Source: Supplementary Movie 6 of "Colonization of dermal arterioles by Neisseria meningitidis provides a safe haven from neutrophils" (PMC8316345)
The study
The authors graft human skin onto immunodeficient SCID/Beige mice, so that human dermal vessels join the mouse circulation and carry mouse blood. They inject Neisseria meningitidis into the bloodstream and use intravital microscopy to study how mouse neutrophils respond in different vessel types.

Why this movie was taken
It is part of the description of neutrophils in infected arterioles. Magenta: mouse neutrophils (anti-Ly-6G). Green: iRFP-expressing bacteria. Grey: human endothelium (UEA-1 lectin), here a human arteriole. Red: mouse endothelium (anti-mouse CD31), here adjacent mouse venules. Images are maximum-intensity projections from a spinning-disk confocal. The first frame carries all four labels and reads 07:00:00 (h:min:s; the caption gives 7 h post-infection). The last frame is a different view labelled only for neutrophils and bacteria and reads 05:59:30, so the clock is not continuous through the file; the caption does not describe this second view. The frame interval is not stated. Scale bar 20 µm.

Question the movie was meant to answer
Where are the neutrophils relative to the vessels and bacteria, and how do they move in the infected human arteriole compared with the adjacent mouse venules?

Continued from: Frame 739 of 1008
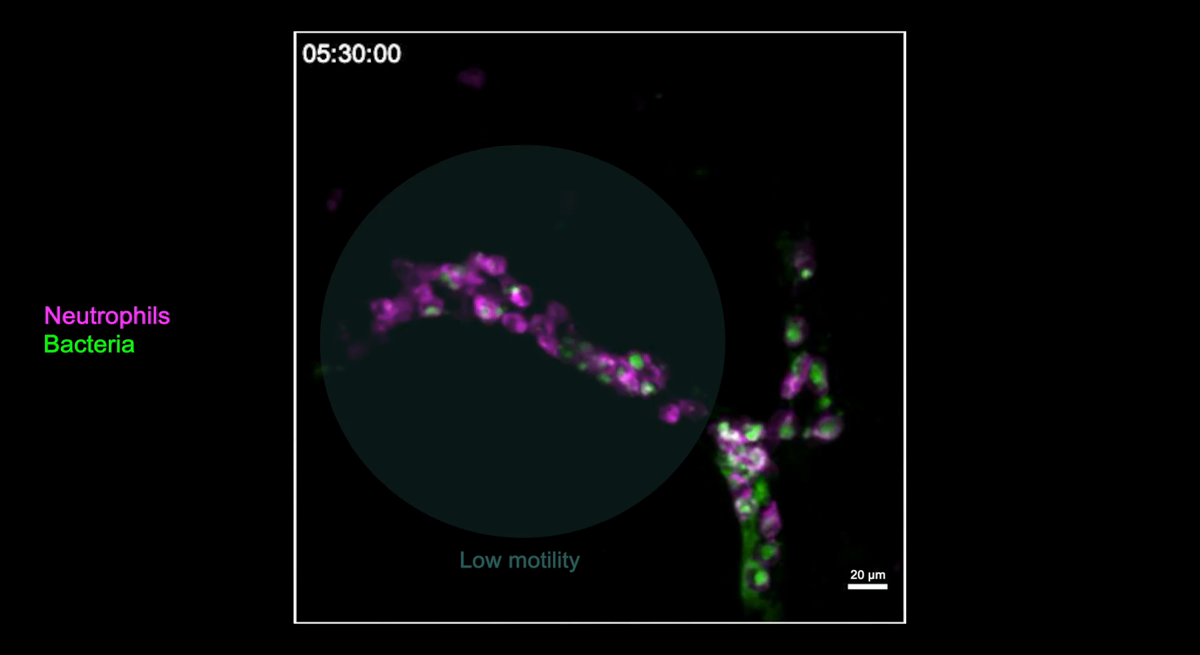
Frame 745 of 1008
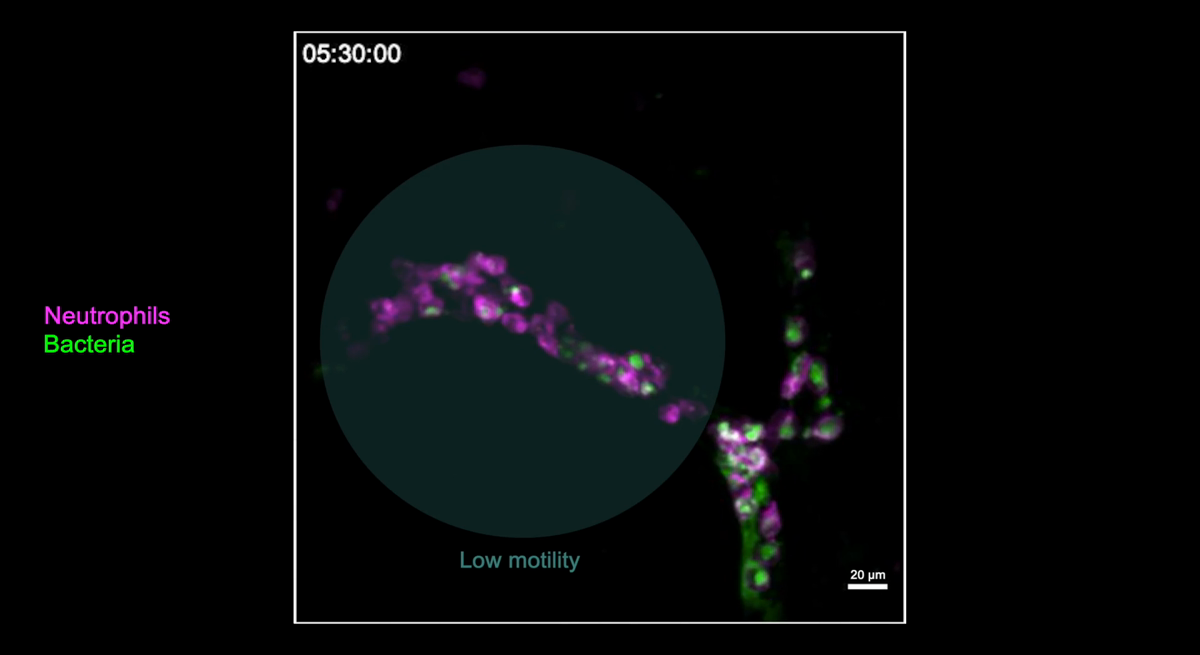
The neutrophils and bacteria are unchanged: the clock is still held at 05:30:00, every neutrophil and iRFP focus keeps its place, and only the authors' low-motility marking strengthens. This stillness gives no evidence of arrest or of poor flow.

Flow direction in this venule is unknown. That matters for the biology, because I cannot say whether the marked neutrophils met blood-borne bacteria before or after the junction cells did. The useful test once time runs is whether the iRFP-poor neutrophils in this group hold still as firmly as their iRFP-loaded neighbours.

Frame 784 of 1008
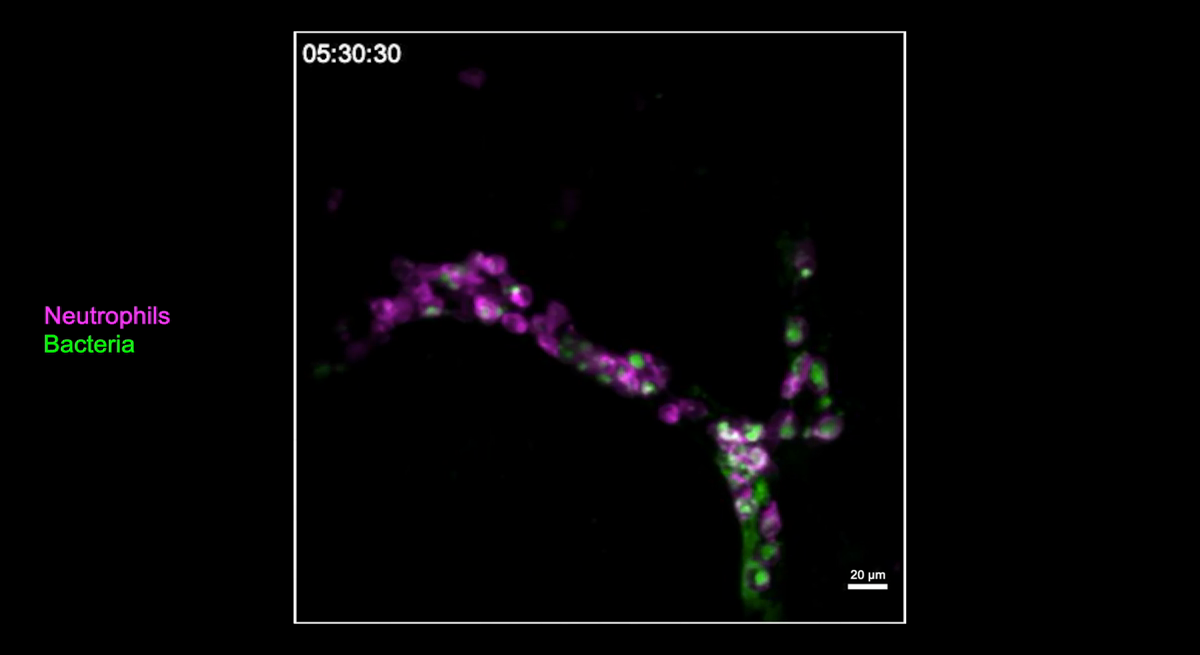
Neutrophils in this human venule hold their positions through the first 30 seconds of real time, now that the clock has started. In the marked group, iRFP-poor cells, including the one nearest the junction, stay as still as neighbours overlapping strong iRFP cores, and outlines barely change. At the roughly 13 µm per minute of the crawling mouse-venule neutrophil, a cell would have shifted more than 6 µm, over half its width, and none here visibly does. A visible bacterial load is therefore not needed for this brief stillness, although small or dim bacteria could be missed.

Firm integrin adhesion, crowding, or poor flow in a packed lumen could each hold these cells. The junction and side-branch neutrophils also stay put, so no contrast within the venule has emerged. Crawling neutrophils often pause, and one step cannot separate a pause from lasting arrest; several minutes are needed.

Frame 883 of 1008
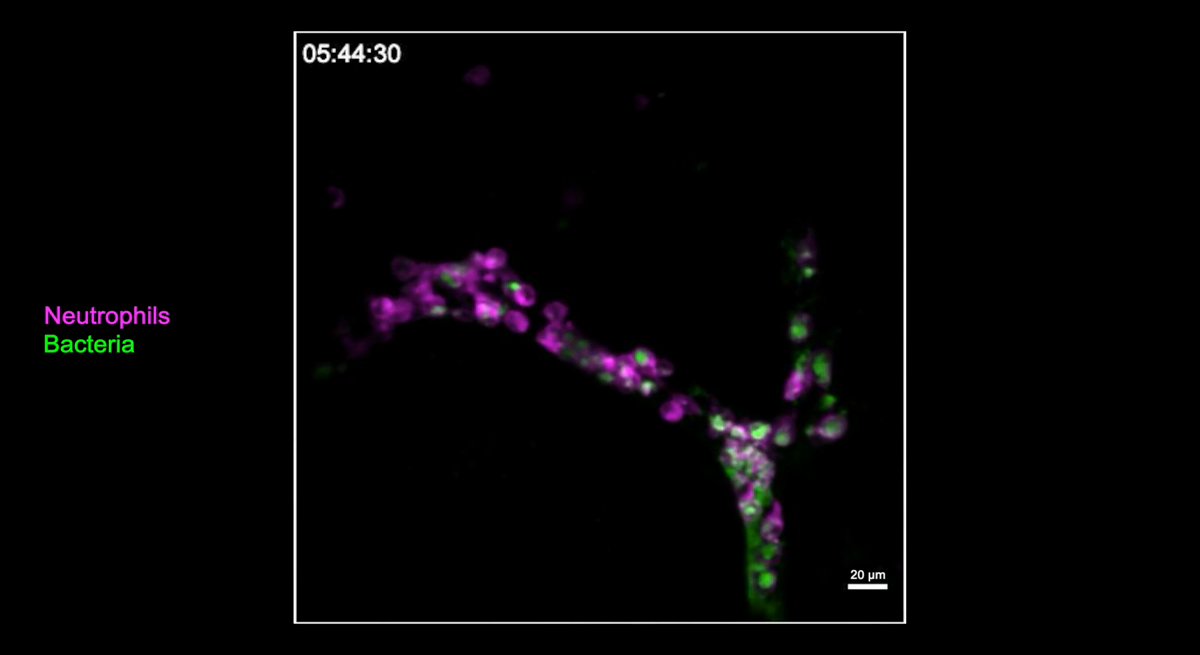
Neutrophils of the marked group now show sustained low motility: over 14 minutes they keep their order and neighbours, with only small shape changes and almost no drift. iRFP-poor cells, including the one nearest the junction, hold as firmly as iRFP-loaded ones. At the mouse-venule crawling rate they could have covered well over 100 µm, so this is more than a pause. A venule does not guarantee crawling, and a visible bacterial load in each cell is not required for stillness. No obvious newcomers join, so firm adhesion, crowding or poor flow through a plugged, perhaps thrombosed, lumen remain possible. One iRFP focus that first overlapped a neutrophil comes to lie beside it as the cell rounds, so overlap does not always mean uptake.

The junction is more active without dispersing. Two bright iRFP foci across its top move apart from about 15 to 21 µm, a neutrophil with an iRFP core beside them shifts back and forth by several micrometres, and cell-sized outlines give way to finer, intermixed Ly-6G and iRFP foci. The iRFP patch just below shrinks. Neutrophils are probably reshaping around and breaking up bacterial aggregates, perhaps engulfing them, though changing overlap or focus could produce the same pattern.

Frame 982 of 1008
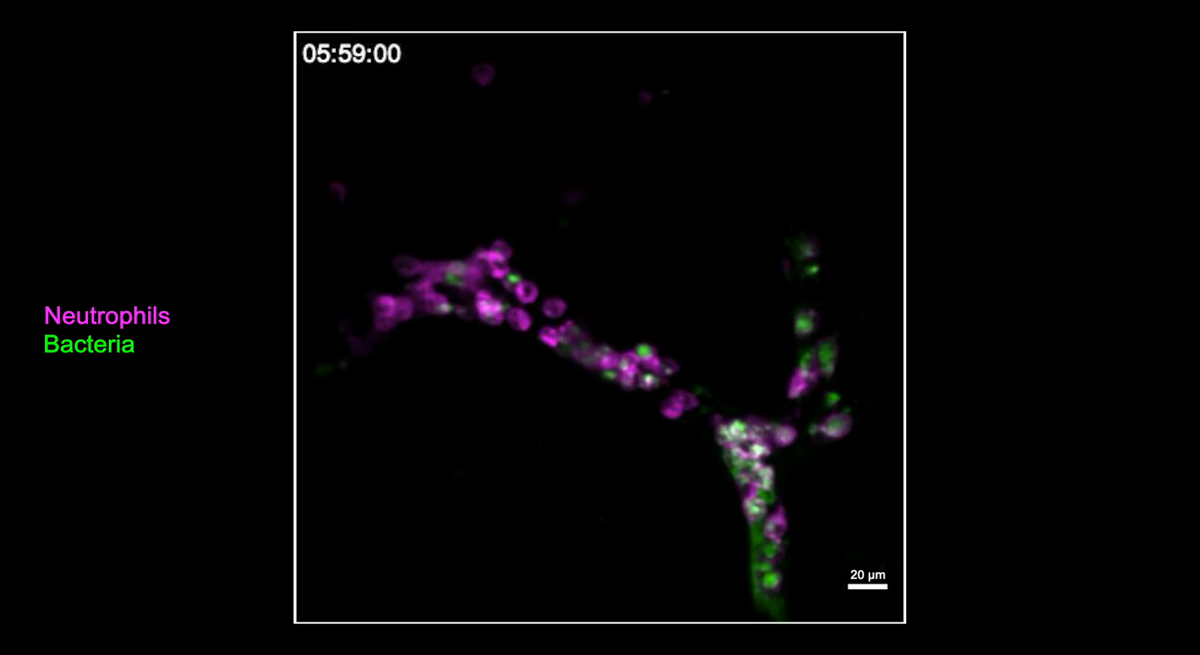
The junction neutrophils keep working on bacteria locally while the rest of this human venule stays nearly still. Over about eight minutes, the two bright iRFP foci across the top of the junction draw together from about 21 to 12 µm; one then fades into its surroundings, leaving a single bright focus. In the neutrophil beside them, the distinct iRFP core disappears into Ly-6G signal that nearly doubles, while its total iRFP hardly changes, as expected if bacteria are taken in or covered rather than destroyed. Intense Ly-6G–iRFP overlap then extends down one side of the junction. Neutrophils are probably pulling together, remodelling or engulfing bacterial aggregates, though aggregate fusion or shifting overlap in depth could contribute. The iRFP coat in the branch below persists, so there is no wholesale clearance.

Neutrophils of the marked group, iRFP-poor and iRFP-loaded alike, have now kept their order for about 29 minutes, several becoming rounder. They resemble those in the human arteriole more than the mouse-venule crawlers. Yet in another human venule of this study, sparsely colonized at 3 h, neutrophils crawled and engulfed adherent bacteria, so infected human endothelium alone does not hold them. Later or heavier infection, packing or impeded flow are better candidates, and vessel type may still matter.

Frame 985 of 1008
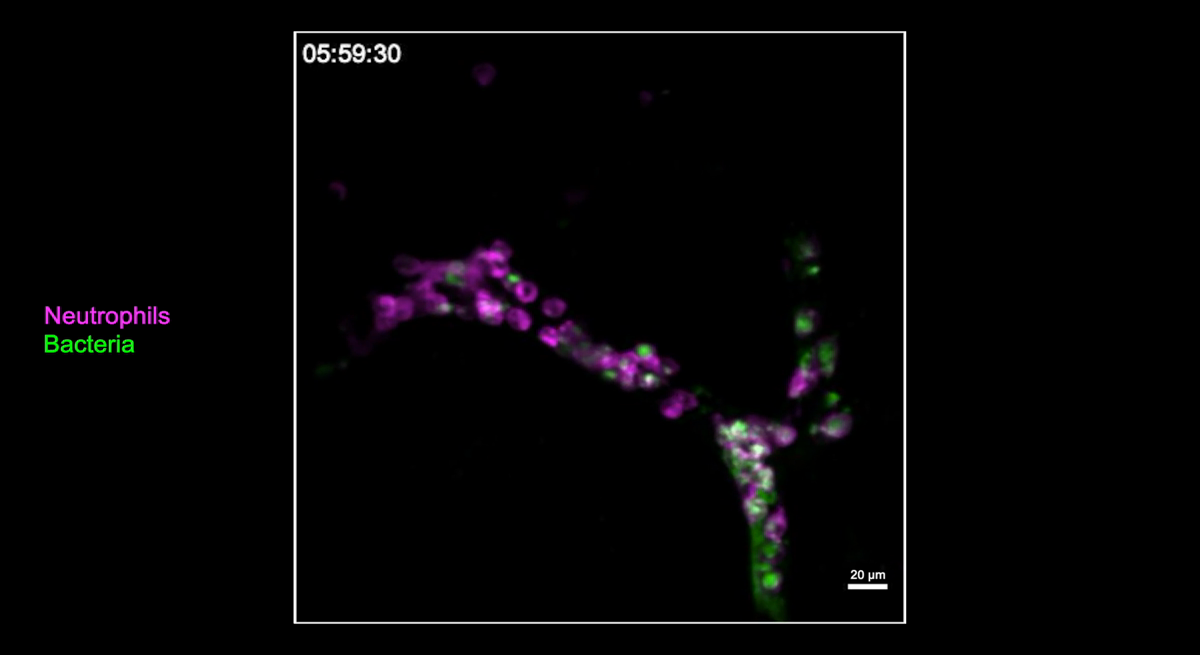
The human venule's neutrophils hold still over this last 30-second step, in both the marked group and the junction, and every iRFP focus keeps its place. The step alone says little, but it completes about half an hour in which the marked neutrophils did not crawl away.

Their shape offers a clue to why. Several iRFP-poor cells between the dense group and the junction are round, with Ly-6G as a smooth rim and no elongated, front-to-back form like that of the mouse-venule crawler. These neutrophils are probably not polarized for migration. Some also have gaps around them, so packing against other neutrophils cannot be all that holds them. Firm adhesion without crawling, or trapping among unlabelled platelets, fibrin or red cells in poorly flowing blood, would both fit; a flow tracer or platelet label would separate them.

The junction neutrophils keep their dense iRFP overlap and the bacterial coat below persists, so neither shows clearance here.

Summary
Neisseria meningitidis colonizes the human vessels of the graft, and mouse neutrophils arriving in the blood meet it there. At 7 h, bacteria line long stretches of the human arteriole, while the adjacent mouse venules show no comparable coat. From 07:00 to 07:30, arteriolar neutrophils, in a packed cluster and as three isolated cells, keep their places apart from the wall's drift of about 12 µm. Their Ly-6G overlaps bacterial iRFP, so they have probably engulfed or bound bacteria. Neutrophils at the mouse-venule junction lack that overlap; many reposition and change shape, one crawls about 55 µm in four minutes, and others repeatedly travel along a mouse vessel leading to the junction.

A separate recording, 05:30 to 05:59:30, shows an infected human venule. It holds many more neutrophils, and the marked group keeps its order throughout whether or not its cells carry visible bacteria. At the junction, neutrophils and bacterial aggregates rearrange locally, and the coat below persists. This human venule has gathered more neutrophils than the arteriole, probably through E-selectin, which infection induces on human endothelium (PMC12711198), or slower flow, yet in both vessels the neutrophils then largely stay put.

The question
The movie answers location and movement fairly clearly, but the cause only partly. Neutrophils in the human arteriole lie within its outline, clustered among bacteria in the lower segment or isolated in the middle, and largely absent from the heavily coated upper segment (frame 196). Removing the UEA-1 signal shows that their overlap is with bacteria (379). In half a minute they keep nearly nine tenths of their outline in place, against about half at the mouse-venule junction, where some cells nonetheless stay still (397, 496, 553). The human venule shows that venules do not guarantee crawling (784, 883, 985). Nor does infected human endothelium prevent it: in the study's other movie of a sparsely colonized human venule at 3 h, neutrophils crawl. Stage and bacterial load, packing and flow therefore remain confounded with vessel type. Projections cannot prove engulfment, wall contact or a position inside the lumen.

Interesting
First, the densely colonized upper arteriole attracts no neutrophils, while the cluster sits beside a diffuse CD31 patch. Platelets, perhaps in a thrombus, may capture or trap neutrophils there; platelet aggregates and mild thrombosis are known in these grafts at 6 h (PMC3554624). I am confident of the pattern, but not of the platelets. Labelling CD41 and fibrin with a flow tracer, then depleting platelets, would test this.

Second, iRFP-poor neutrophils in the human venule stay as still as loaded ones, and several are round with gaps around them. Visible bacterial load in each cell is therefore probably not what stops them; failed polarization, firm adhesion or poor flow could. The mouse vessel beside the arteriole visibly carries neutrophils, whereas no passing neutrophils are evident in either human vessel, though this does not measure flow. Confidence is moderate, since dim bacteria could be missed. Flow imaging, actin reporters and integrin blockade would separate these.

Third, two bacterial foci at the human-venule junction move apart from about 15 to 21 µm in 14 minutes, then draw together to 12 µm in eight before one fades, beside reshaping neutrophils. This back-and-forth fits neutrophils pulling or engulfing aggregates better than simple fusion, though depth changes could mimic it. Confidence is low to moderate. Three-dimensional imaging, pH-sensitive bacteria and neutrophil depletion would distinguish these.

